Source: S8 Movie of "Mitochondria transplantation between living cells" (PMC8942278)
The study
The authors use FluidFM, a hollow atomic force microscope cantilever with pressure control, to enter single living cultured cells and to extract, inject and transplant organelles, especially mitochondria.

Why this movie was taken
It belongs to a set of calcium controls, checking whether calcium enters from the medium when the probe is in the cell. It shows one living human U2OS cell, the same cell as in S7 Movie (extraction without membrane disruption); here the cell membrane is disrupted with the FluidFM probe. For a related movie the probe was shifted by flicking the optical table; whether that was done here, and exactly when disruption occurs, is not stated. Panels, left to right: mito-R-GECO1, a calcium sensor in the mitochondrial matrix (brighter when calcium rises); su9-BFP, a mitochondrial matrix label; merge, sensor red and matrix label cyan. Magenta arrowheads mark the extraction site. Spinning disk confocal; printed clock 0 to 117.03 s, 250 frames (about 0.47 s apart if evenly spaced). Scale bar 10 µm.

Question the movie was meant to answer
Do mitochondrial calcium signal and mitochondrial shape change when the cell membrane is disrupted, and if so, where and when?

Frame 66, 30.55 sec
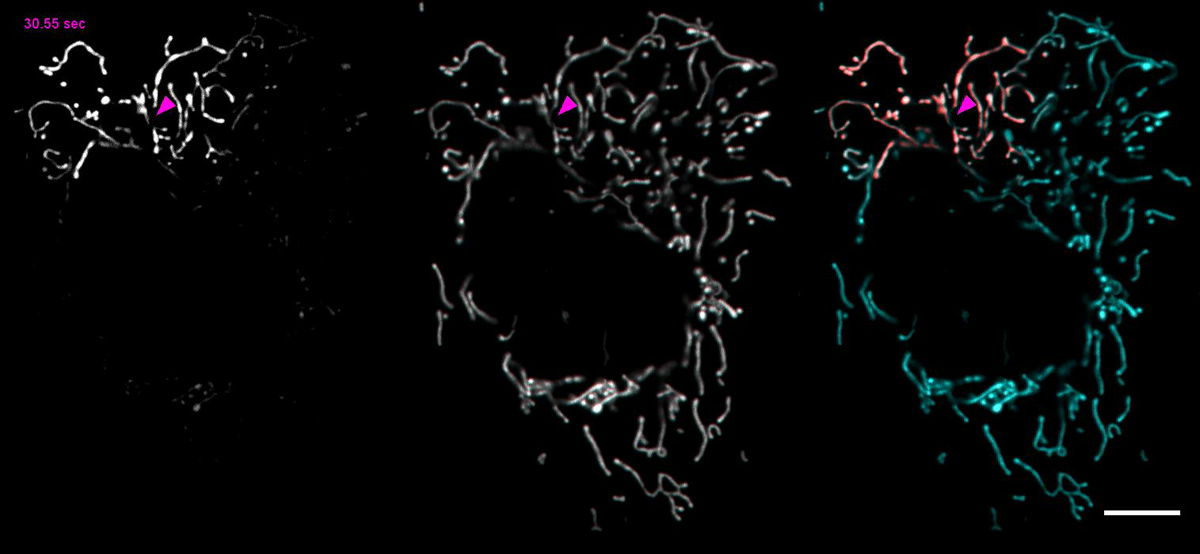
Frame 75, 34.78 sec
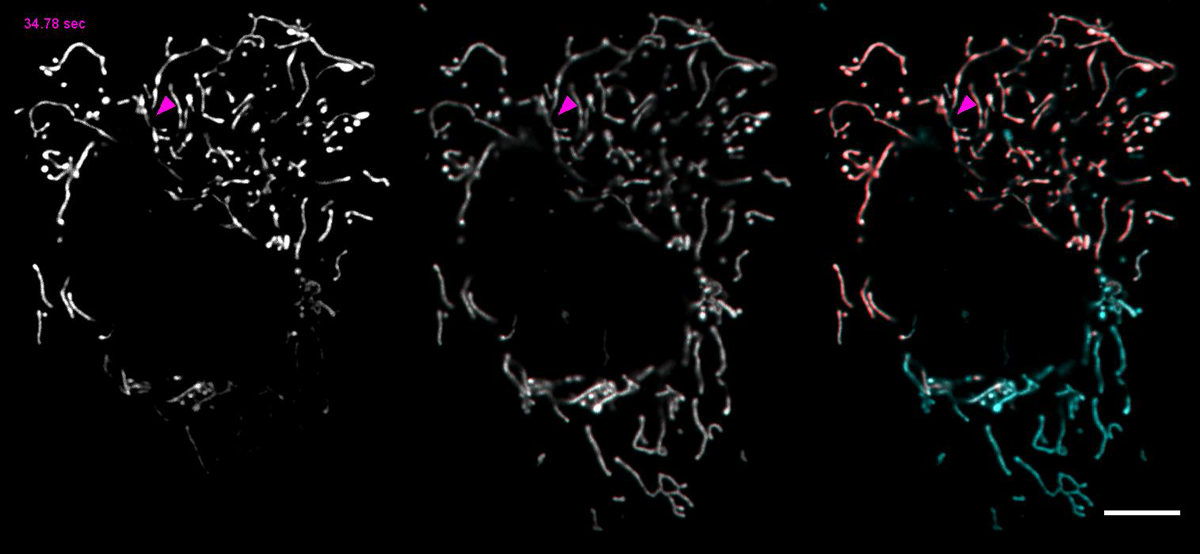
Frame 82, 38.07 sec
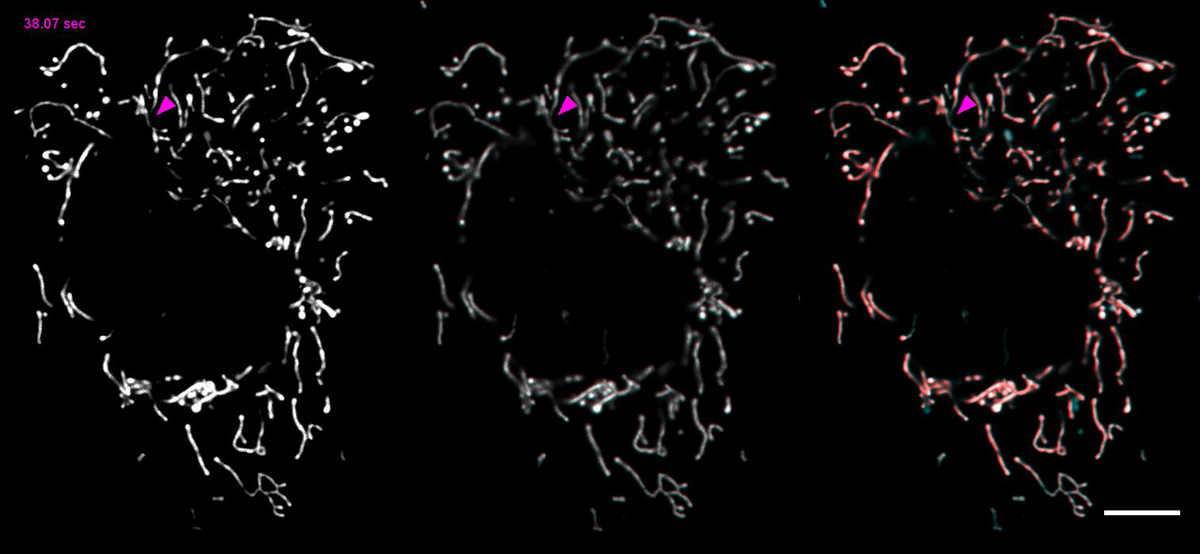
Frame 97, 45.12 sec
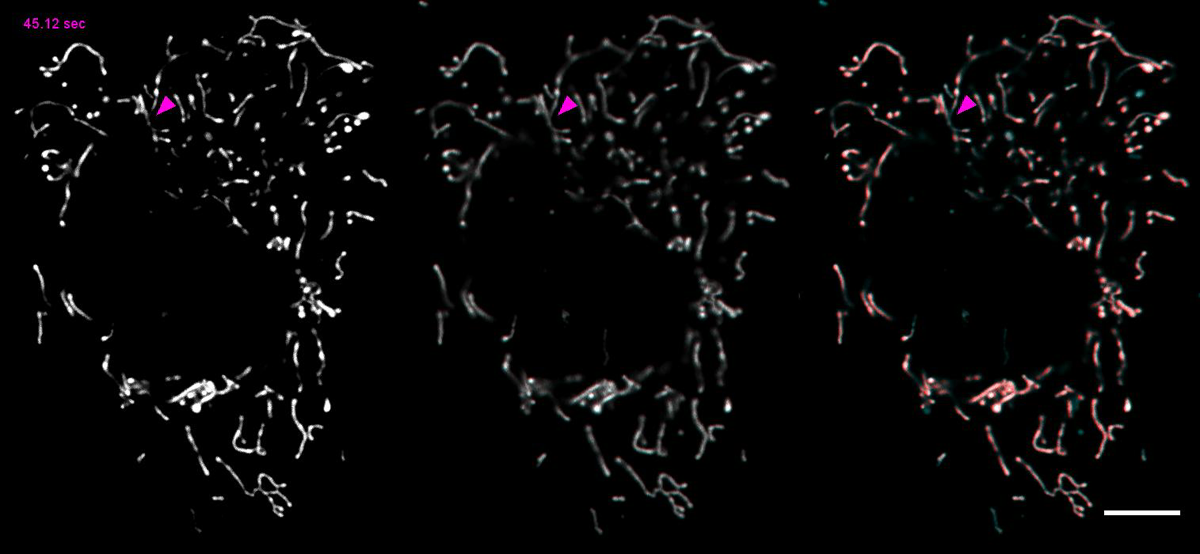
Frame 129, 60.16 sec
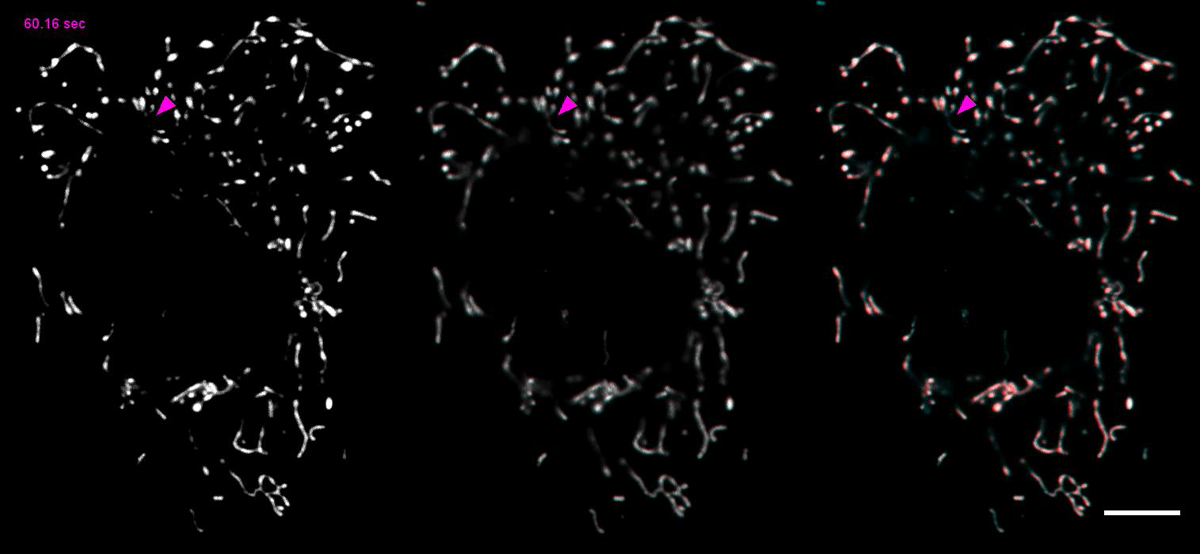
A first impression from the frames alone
Each tubule beads at a similar delay after its own calcium loading. Frames: matrices load from about 24 s at the wound to 38 s at the far tip while still tubular. Beading follows in loosely the same order: near the wound by about 55 s, far tip by 68-70 s. The notes put the delay at about 32 s (mostly 26-38 s) regardless of distance. Known: calcium influx can trigger pearling, inner-membrane constriction or Drp1-actin fission. Inference: each mitochondrion may start its own slow process, such as ion and water uptake or loss of membrane support, when it loads. Neighbours differing by seconds argues against a purely mechanical front from the probe. Alternatively, cell-wide swelling sets the time; loading spans only about 13 s, so a shared clock with scatter is not fully excluded.

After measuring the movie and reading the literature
Mitochondria bead half a minute after calcium loading
In one torn human cell, calcium filled the mitochondria from the wound outwards within about 13 seconds and the tubes broke into beads roughly 30 seconds later, but this single movie cannot say whether each mitochondrion kept its own time or the whole cell set it.

The decisive test, bead time against each tubule's own loading time, was run and did not settle the claim. The blocking tests (EGTA, MCU or Drp1 loss, osmotic support in a torn cell) cannot be run on these movies.

What is seen, in one U2OS cell: matrix calcium signal rises first at the arrowhead (frame 53, 24.4 s) and reaches the far tip by about 37-38 s, with tubules intact; loading follows distance (r=0.94). The network then beads: about 7 of 53 segments are strongly uneven at 52 s and about 45 of 53 at 75 s, with true gaps and spheres in the frames. In 34 clean segments the lag is 31.4 s, SD 5.0 s; patches give 34.4 s. The reader's ~32 s is right in size.

What sets the lag is open. The consensus slope is 0.69 +/- 0.25, but only 1 of 4 metrics excludes zero, and without the four earliest loaders it is 0.31 +/- 0.33. All 4 earliest loaders bead by 60 s and all 6 latest at 62 s or later, yet 3 of 6 loading at 34-36 s bead at 53-59 s. Delay is scarcely less scattered than bead time, metrics disagree by ~5 s against a 13 s spread in loading, and peak calcium signal predicts nothing. Using all segments weakens the relation further. A shared clock or a second front from the wound fits about as well.

The sister movies limit the cause. In S9 the matrices load, yet at most 3 of 19 segments bead in about 160 s, so a calcium rise alone is not sufficient; a larger overload or something else entering through the tear is needed. In S7, the same cell undisrupted, there is no wave and no cell-wide rounding, but my unevenness measure still rises as focus is lost, so small early rises in S8 should not be trusted. Probe traction is unlikely to explain beading across disconnected tubules, but may help the first ones at the wound.

The paper already reports radial influx, then rounding and cell death, and explains S9 as below the permeability-transition threshold. Calcium-driven beading and rounding within tens of seconds after uncoupling are known. Only the measured lag is added.

Verdict: sequence and ~30 s lag real in this cell; local timer unproven; mechanism untested; modest interest. Next: stagger loading over more than 30 s, with a potential dye and cyclosporin.

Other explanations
(1) Shared cell-wide clock (swelling, ATP loss, cytoskeletal collapse) with local scatter, ~35%. For: flat bead times in the 27-36 s loading bins; slope 0.31 without early loaders; squared error of clock against timer is 789 vs 1033 for first gap and 3383 vs 3418 for steepest rise. Against: 1723 vs 1557 for CV and 1843 vs 1377 for blobness favour the timer; full-set slope t=2.8.
(2) A second, slower front from the wound running parallel to calcium, ~25%, not exclusive of (1). For: loading and distance r=0.94. Against: bead time correlates a little less with distance than with loading (0.28 vs 0.38, CV).
(3) Mechanical pearling by the probe, ~5% for the cell-wide beading. Against: disconnected tubules across the cell bead late, and in S9 and S10 pearling stays local. For, near the wound: unevenness of the closest segments rises within ~20 s, and these carry most of the slope.
(4) Focus or display artefact, <5% for beading itself, since spheres persist and sharpen after frame 160; but likely to bias single bead times, as S7 shows.
(5) Drp1 or actin fission after calcium: not tested.

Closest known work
Nearest: PMC8942278 (source, opened): same movie, radial wave then rounding, threshold idea. Left as new: only the measured lag (~31 s, 34 segments, one cell) and an inconclusive test of what sets it.
PMC5472732 (Cho 2017, passages opened): matrix calcium induces inner-compartment constriction and K+-mediated bulging, A23187 gives robust beading and fragmentation; neurons, no wound wave, no lag per mitochondrion in the passages read.
PMC13627768 (review, passages opened): calcium, counter-ions and water proposed to drive pearling, citing Landoni et al. for pearling within seconds of influx, faster than here; primary paper not opened.
PMC5762872 (passages opened): CCCP turns tubules to spheroids starting within tens of seconds, also without Drp1; different trigger.
PMC4755738 (abstract only): ionomycin, actin then Drp1.
Nemani 2018 (reference list only; search 34 did not find it): a lead.

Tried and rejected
Unfiltered object-mask blobness: weak range. All 51 segments: slopes 0.18 (CV), 0.53 (steepest rise), 0.40 (first gap), all including 0, and 0.87 for blobness (0.30 to 1.43, n=42); partials null. This set includes crowded or already uneven segments, so the choice to filter favours the timer. Stricter filter (n=25): 0.64 (CV, 0.03 to 1.12), 0.74, 0.85 (blobness, 0.20 to 1.44), 0.27. Patches: least-squares slope 1.23 (p=0.02) but Theil-Sen interval -0.09 to 1.96. BFP half-drop against loading: rho 0.25, p 0.15. Bead time or delay against peak GECO, and delay against length: no relation, which gives no support to a dose-dependent timer. Automated absolute-gap threshold fired on pre-existing dim spots. Metrics agree poorly (rho 0.13-0.68). CV also rises with focus loss in S7. S10 numbers were cut off in the output, so S10 is by eye only.

